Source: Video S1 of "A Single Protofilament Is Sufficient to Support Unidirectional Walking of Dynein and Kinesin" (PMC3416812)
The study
The authors use purified proteins, with no cells, to ask how many protofilaments (the lengthwise rows of tubulin in a microtubule) the motors dynein and kinesin need as a track. They compare ordinary microtubules with zinc-induced tubulin sheets, whose protofilaments are arranged differently, with or without glutaraldehyde fixation.

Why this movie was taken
It is the ordinary, unfixed microtubule condition in the gliding assay on dynein, for comparison with fixed microtubules and zinc-sheets. The glass is coated with cytoplasmic dynein from porcine brain and blocked with BSA; the microtubules are polymerised from purified porcine brain tubulin. The assay buffer contains 1 mM ATP and paclitaxel. Single panel, dark-field microscopy, greyscale: the polymers are seen by scattered light, with no fluorescent marker, and the dynein itself is not labelled. The paper does not identify the bright round spot near the centre. Yellow scale bar 2 µm. Playback is sped up 40-fold; no clock is printed and the frame interval is not stated for this movie.

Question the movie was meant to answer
Do microtubules change position on a dynein-coated surface and, if so, along what kind of paths?

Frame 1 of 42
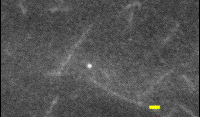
Microtubules made only of purified porcine brain tubulin lie on glass coated with cytoplasmic dynein, so anything that moves them must come from motor and track alone. Paclitaxel stabilises the lattice, making growth or shortening an unlikely cause of displacement, and BSA limits direct sticking to glass. Dynein normally binds tubulin through a small domain at the tip of a stalk, and ATP turnover in its AAA+ ring drives it toward the minus end. With the motor fixed to the glass, the same stepping should push a microtubule with its plus end leading. At 1 mM ATP, fuel should not be limiting. The experiment asks whether ordinary, unfixed microtubules glide and along what paths, as the reference for fixed microtubules and zinc-sheets.

At the start, about a dozen microtubules lie sparsely and in mixed directions, from roughly 3 µm to more than 12 µm long, so dynein has not been given a prealigned array. The longer ones are nearly straight or gently curved, as expected of stiff tubes; a sharp angle at one end of an 11 µm one could be a bend or a second filament touching it. Their faint scattering shows neither polarity nor motor contacts, and a single frame cannot show whether they are gliding. The bright spot is unidentified but may serve as a positional reference if it stays put.

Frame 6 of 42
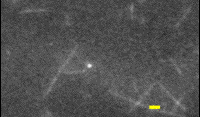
Surface-bound dynein is driving the microtubules lengthwise. The roughly 11 µm filament slides along its own axis by about 5 µm, its length little changed and its rear following the line its front took. Several neighbours travel in other directions: one near the top moves along its axis away from the centre, the long curved one advances the opposite way, and two on the right run obliquely toward the top. The bright spot stays put. Fluid flow or stage drift would carry everything together, so the motors are the likely source of force, probably pushing each plus end forward; polarity itself is unseen.

The sharp angle noted earlier was a second, shorter filament, which now slides out past the long one on a heading some 120° away from it. They cross without obvious deflection or stalling, perhaps because many dyneins hold each on course. Most advance about 0.7–1 µm per frame, although one near the top moves less; true speed needs the frame interval.

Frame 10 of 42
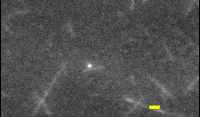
Dynein keeps the microtubules gliding without any visible reversal, each mostly along its own axis. The 11 µm filament advances nearly 4 µm at constant length, its rear retracing its track, so its displacement is transport rather than growth at one end and loss at the other. A short filament slides about 3.5 µm past the stationary bright spot without being caught.

A newcomer entering at the bottom edge crosses the 11 µm filament's leading end, and on the right two microtubules that had overlapped draw apart; none is visibly deflected or halted. Dyneins along each one probably keep it on course. Paths can still curve: near the upper left edge, a leading end veers as it advances, probably because the free tip fluctuates before the next dynein captures it.

Speeds differ, from about 0.4 µm per frame for a short filament leaving at the top to 0.9 for the 11 µm one. Local motor density, drag or inactive dyneins could explain this; these frames cannot distinguish them.

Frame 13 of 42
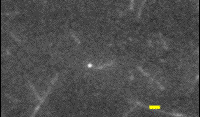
Dynein continues to push most microtubules end-on at about 0.5–1 µm per frame. On the right, a roughly 6 µm filament shifts about 2 µm along its axis with little change in length. At lower left, the shorter filament's rear has nearly cleared the long one, while the long filament slides out at the bottom edge. Neither is visibly deflected, supporting the view that each is held by its own motors.

Paths can bend without stopping transport. The short microtubule that passed the bright spot advances about 2 µm along a shallow curve, and another at upper left turns obliquely. Short filaments probably turn more easily because few dyneins hold them while the free tip searches.

At the top edge, a microtubule end that had been moving slowly now barely shifts, yet a newcomer beside it enters at nearly 1 µm per frame. Since both share the same ATP, a local hold is more likely, perhaps inactive dynein or adhesion to glass.

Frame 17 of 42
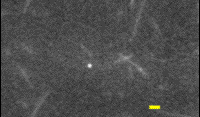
Dynein brings two microtubules into an actual crossing beside the bright spot. The short filament that had passed the spot glides away from it by nearly 4 µm, while the roughly 6 µm filament approaches obliquely, covering about 4 µm. Their leading ends meet, briefly resembling one bent filament, then slide through into an X. Neither visibly stalls, turns or carries the other along, so each is probably driven by its own dyneins, with one leading tip riding over the other and being recaptured by motors beyond.

At lower left the shorter filament has now separated completely from the 11 µm one, and both keep their headings, so that crossing left no lasting link.

The newcomer at the top extends its path by about 3.5 µm, close to 0.9 µm per frame. The short filament beside it, whose front has already left the field, holds still at first and then withdraws by about 0.7 µm, so its stall is giving way. A hold that lets go suits inactive dynein or glass adhesion, although a patch with few active motors would look the same.

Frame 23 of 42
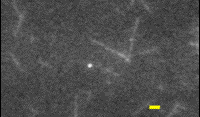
Dynein resolves the crossing beside the bright spot by carrying both partners off on their own headings. The 6 µm microtubule slides 5–6 µm along its axis, while the shorter one leaves the opposite side on a shallow curve, covering some 4.5 µm. Neither drags the other, so the X was an overlap without a lasting link, as expected if each is driven by its own motors. A third, faint short filament lies through the junction and creeps much more slowly.

Speed is not fixed for a given filament. The newcomer from the top slows to roughly 0.4 µm per frame for two frames as its tip reaches a small, faint stationary spot, then slides on across it, averaging about 0.6 µm per frame, below its earlier rate. A surface particle or inactive dynein may have braked it, but a local shortage of active dynein is also possible. Its tip now meets the rear of the 6 µm filament, forming a V.

Another short microtubule passes the bright spot at about 1 µm per frame and turns gradually. At left, two neighbours glide in opposite directions, again excluding flow. The short filament leaving at the top edge has paused again, shifting only about 0.3 µm.

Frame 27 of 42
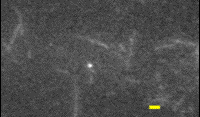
Dynein frees a filament that had seemed held. The microtubule end at the top edge, which had stopped, crept and stopped again, withdraws over about three frames and is then out of view. This stepwise, progressive exit suggests intermittent gliding more than sudden detachment, perhaps because active dyneins overcame an inactive motor or a contact with the glass.

The V beside the bright spot also opens. The 6 µm arm slows to about 0.4 µm per frame for two frames, then slides away at roughly 1 µm per frame, leaving the slow short filament behind at the junction. The arm from the top keeps its heading at about 0.6 µm per frame, still passing the small stationary spot. The slow phase could reflect drag at the contact, but local motor supply would explain it equally well.

On the right, two filaments approach from opposite sides and their tips now touch, forming an apparent arch whose outcome is undecided. A long one entering straight from the bottom edge advances at about 0.7 µm per frame, while a short one at left curves gradually as it glides.

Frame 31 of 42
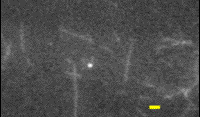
Dynein settles the undecided arch on the right: the microtubule from the left keeps sliding right into the overlap, and the arm from the right proves to be two filaments whose tips emerge beyond it, fanning leftward as two separate lines. The touching tips had neither joined nor stalled. Overlap hides most individual speeds.

The filament from the bottom edge meets a short one passing almost at right angles. Their tips briefly form a corner, yet the long one continues at about 0.6 µm per frame, advancing about 2.5 µm in all, while the short one crosses by nearly 2 µm. The corner was therefore only two ends in passing, with no clear stall, and motors along the rest of each filament probably keep pushing while one tip climbs over the other.

The former V partners keep gliding, the 6 µm one at about 0.8 µm per frame. At left, an apparent bend separates into two filaments with diverging headings. At lower right, several filaments converge along curved lines, but overlap leaves their identities, and so any sharp bending, unresolved.

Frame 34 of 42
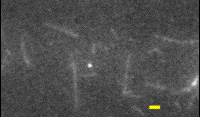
Dynein brings the right-angle crossing left of the bright spot to a clean end. The short microtubule slides about 2.7 µm, and its rear clears the longer one, which keeps its heading as its own rear emerges from the bottom edge. The crossing left no lasting link.

The V partner that had come from the top meets another track: after advancing about 2.2 µm, its tip touches a short filament arriving from the right, forming an L whose outcome is open. The other partner, the 6 µm filament, is now at upper left and glides at 0.9 µm or slightly more per frame at constant length.

At upper right, the line lengthens at both ends, probably because filaments sliding in opposite directions draw apart; paclitaxel makes growth unlikely. Below it, the second leftward filament continues on its own heading.

At lower right, a bright node travels along an arc at roughly 0.7 µm per frame, brightening near the edge. Overlapping microtubules would scatter more light, but a carried tubulin clump is possible. The arc suggests that guided tips can follow smooth curves, though filament identities remain uncertain.

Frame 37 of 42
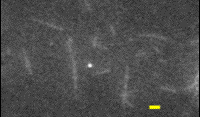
Dynein keeps separating microtubules that had looked joined. At upper right, the long line opens into two pieces, and the left one, about 4.5 µm long, glides away at roughly 0.9 µm per frame while the other exits to the right, supporting sliding overlap over growth. A small arch below it also parts: the short leftward filament slides off by about 2 µm while the other piece barely moves, so these were probably two touching filaments.

The L beyond the bright spot stays undecided. The filament from the top still advances about 2 µm while its partner's free arm shortens into the overlap, another short filament from below reaches its tip, and a second faint prong appears on the partner's side. Overlap hides which end belongs to which filament.

Left of the spot, the 10–11 µm and 6 µm filaments keep their lengths, at about 0.7 and 0.9 µm per frame, so transport is not visibly waning. At lower right, the bright node leaves the field with its identity unresolved. The short microtubule that earlier passed the spot follows on a similar smooth curve, having turned about 70° since entering at the top, so dynein can carry one filament along a sustained, gentle bend.

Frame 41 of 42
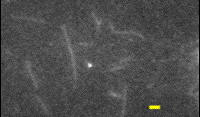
Dynein moves the L's filaments through their overlap. The microtubule from the top slides about 3.6 µm toward and past the bottom edge, while a short line emerges on its far side, its rear still touching. It could be the L's partner, the filament from below, or both lying together, since it scatters more light than either arm did. On the other side a faint short filament heads away, so several tracks shared this junction.

Nearer the spot, two short microtubules glide toward each other by about 2.5 µm each and now lie almost side by side. Flow could not move neighbours in opposite directions, whereas oppositely oriented tracks on shared motors could.

Above the spot, another corner opens as its arms head different ways, so it was two filaments. At upper right, a gliding filament reaches a short, nearly stationary one; its curved rear is probably another short filament joining it, so the apparent bend need not be one flexed tube.

The 10–11 µm filament left of the spot continues at about 0.6 µm per frame while the 6 µm one at upper left keeps 0.9 or slightly more, so transport persists with filament-specific speeds. At lower left, a newcomer nears an oncoming tip; the outcome is open.

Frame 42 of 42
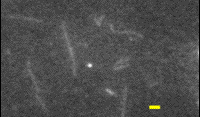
Dynein finishes the crossing left open at the L. The short line slides about 0.9 µm and now lies clear of the filament from the top, so they formed no lasting link. It is shorter and brighter than one frame ago, as expected if two filaments are sliding into fuller overlap, though tilt or height could also change scattering. Nearer the spot, the oppositely moving pair shift about 1 µm past each other into fuller side-by-side overlap, again unlike flow.

At lower left, the gap between the newcomer and the oncoming tip has closed into one apparently continuous line. This is probably two abutting or overlapping filaments, and the movie ends before they pass or stall. The arch at upper right barely changes, while the 10–11 µm filament and the 6 µm one still advance about 0.6–0.8 µm.

Over the movie, ordinary microtubules glide on dynein mainly along their own axes, with brief pauses, filament-specific speeds and no clear reversal. Some paths are nearly straight; six followed over long distances all curve gently toward the same side, by about 15–80°. A small sideways bias in dynein's push is one possible cause. Plus-end-leading motion fits known dynein polarity, but no polarity mark tests it here.

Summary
Dynein fixed to the glass uses ATP to step along tubulin, pushing freely lying microtubules lengthwise. Known minus-end stepping predicts plus ends leading, but polarity is unmarked here. Times are frame numbers because the frame interval is unknown.

From frame 1, sparse, randomly oriented microtubules gave dynein no common direction. By frame 6 they were gliding in different directions while the bright spot stayed still, which argues against flow or drift. An 11 µm filament kept its length and its rear followed its track (frames 1–10), showing transport rather than growth or shortening. Most advanced about 0.5–1 µm per frame.

Microtubules crossed without lasting links (frames 13–23 and 27–34). One short filament at the top edge moved in stops and starts: its end stood still around frames 10–14, withdrew by frame 17, nearly stopped again and left by frame 27. Others only slowed for a frame or two. Gliding continued to frame 42, when an oppositely moving pair slid past each other.

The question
Yes: ordinary microtubules change position on dynein, mainly along their own axes, on straight or gently curved paths, with occasional pauses but no clear reversal. The movie answers this clearly for well-separated filaments. Frames 1–10 show an 11 µm filament gliding nearly straight. Two short ones, followed for about 25–30 µm from the upper edge and the left edge, turn smoothly through roughly 80° (frames 3–40 and 8–42), a radius near 20 µm. Longer filaments turn less, about 15–35°. Paths are only partly resolved where filaments overlap, especially at lower right. Polarity, absolute speed and dependence on ATP or dynein are untested here, as is the comparison with fixed microtubules and zinc-sheets.

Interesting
1. Six long paths all bend toward the same side of their direction of travel, although the filaments head different ways. The shared sense is fairly clear in this field; the cause is a guess. Brain cytoplasmic dynein has been reported to rotate gliding microtubules through side-stepping biased to one direction (PMC4569553), and such a sideways push might steer the free tip. Chance, or the image being mirrored, leaves the true handedness open. Many more tracks, with kinesin on the same glass for comparison, would test it.

2. Microtubules cross with little visible deflection or stalling (frames 13–23, 27–34, 41–42). Many dyneins may hold each on course while its tip climbs over the other. The crossings are clear; the mechanism is a guess. Lower dynein density should increase deflection or stalling, and height-sensitive imaging could show the climb.

3. A short microtubule stops and restarts at least twice while its neighbour glides on (frames 10–26). Inactive dynein, adhesion or patchy active motor could brake it locally. I am fairly sure of the pauses, unsure of the cause. Mapping pause sites over many filaments, with labelled dynein and added inactive motor, would separate fixed obstacles from filament defects.

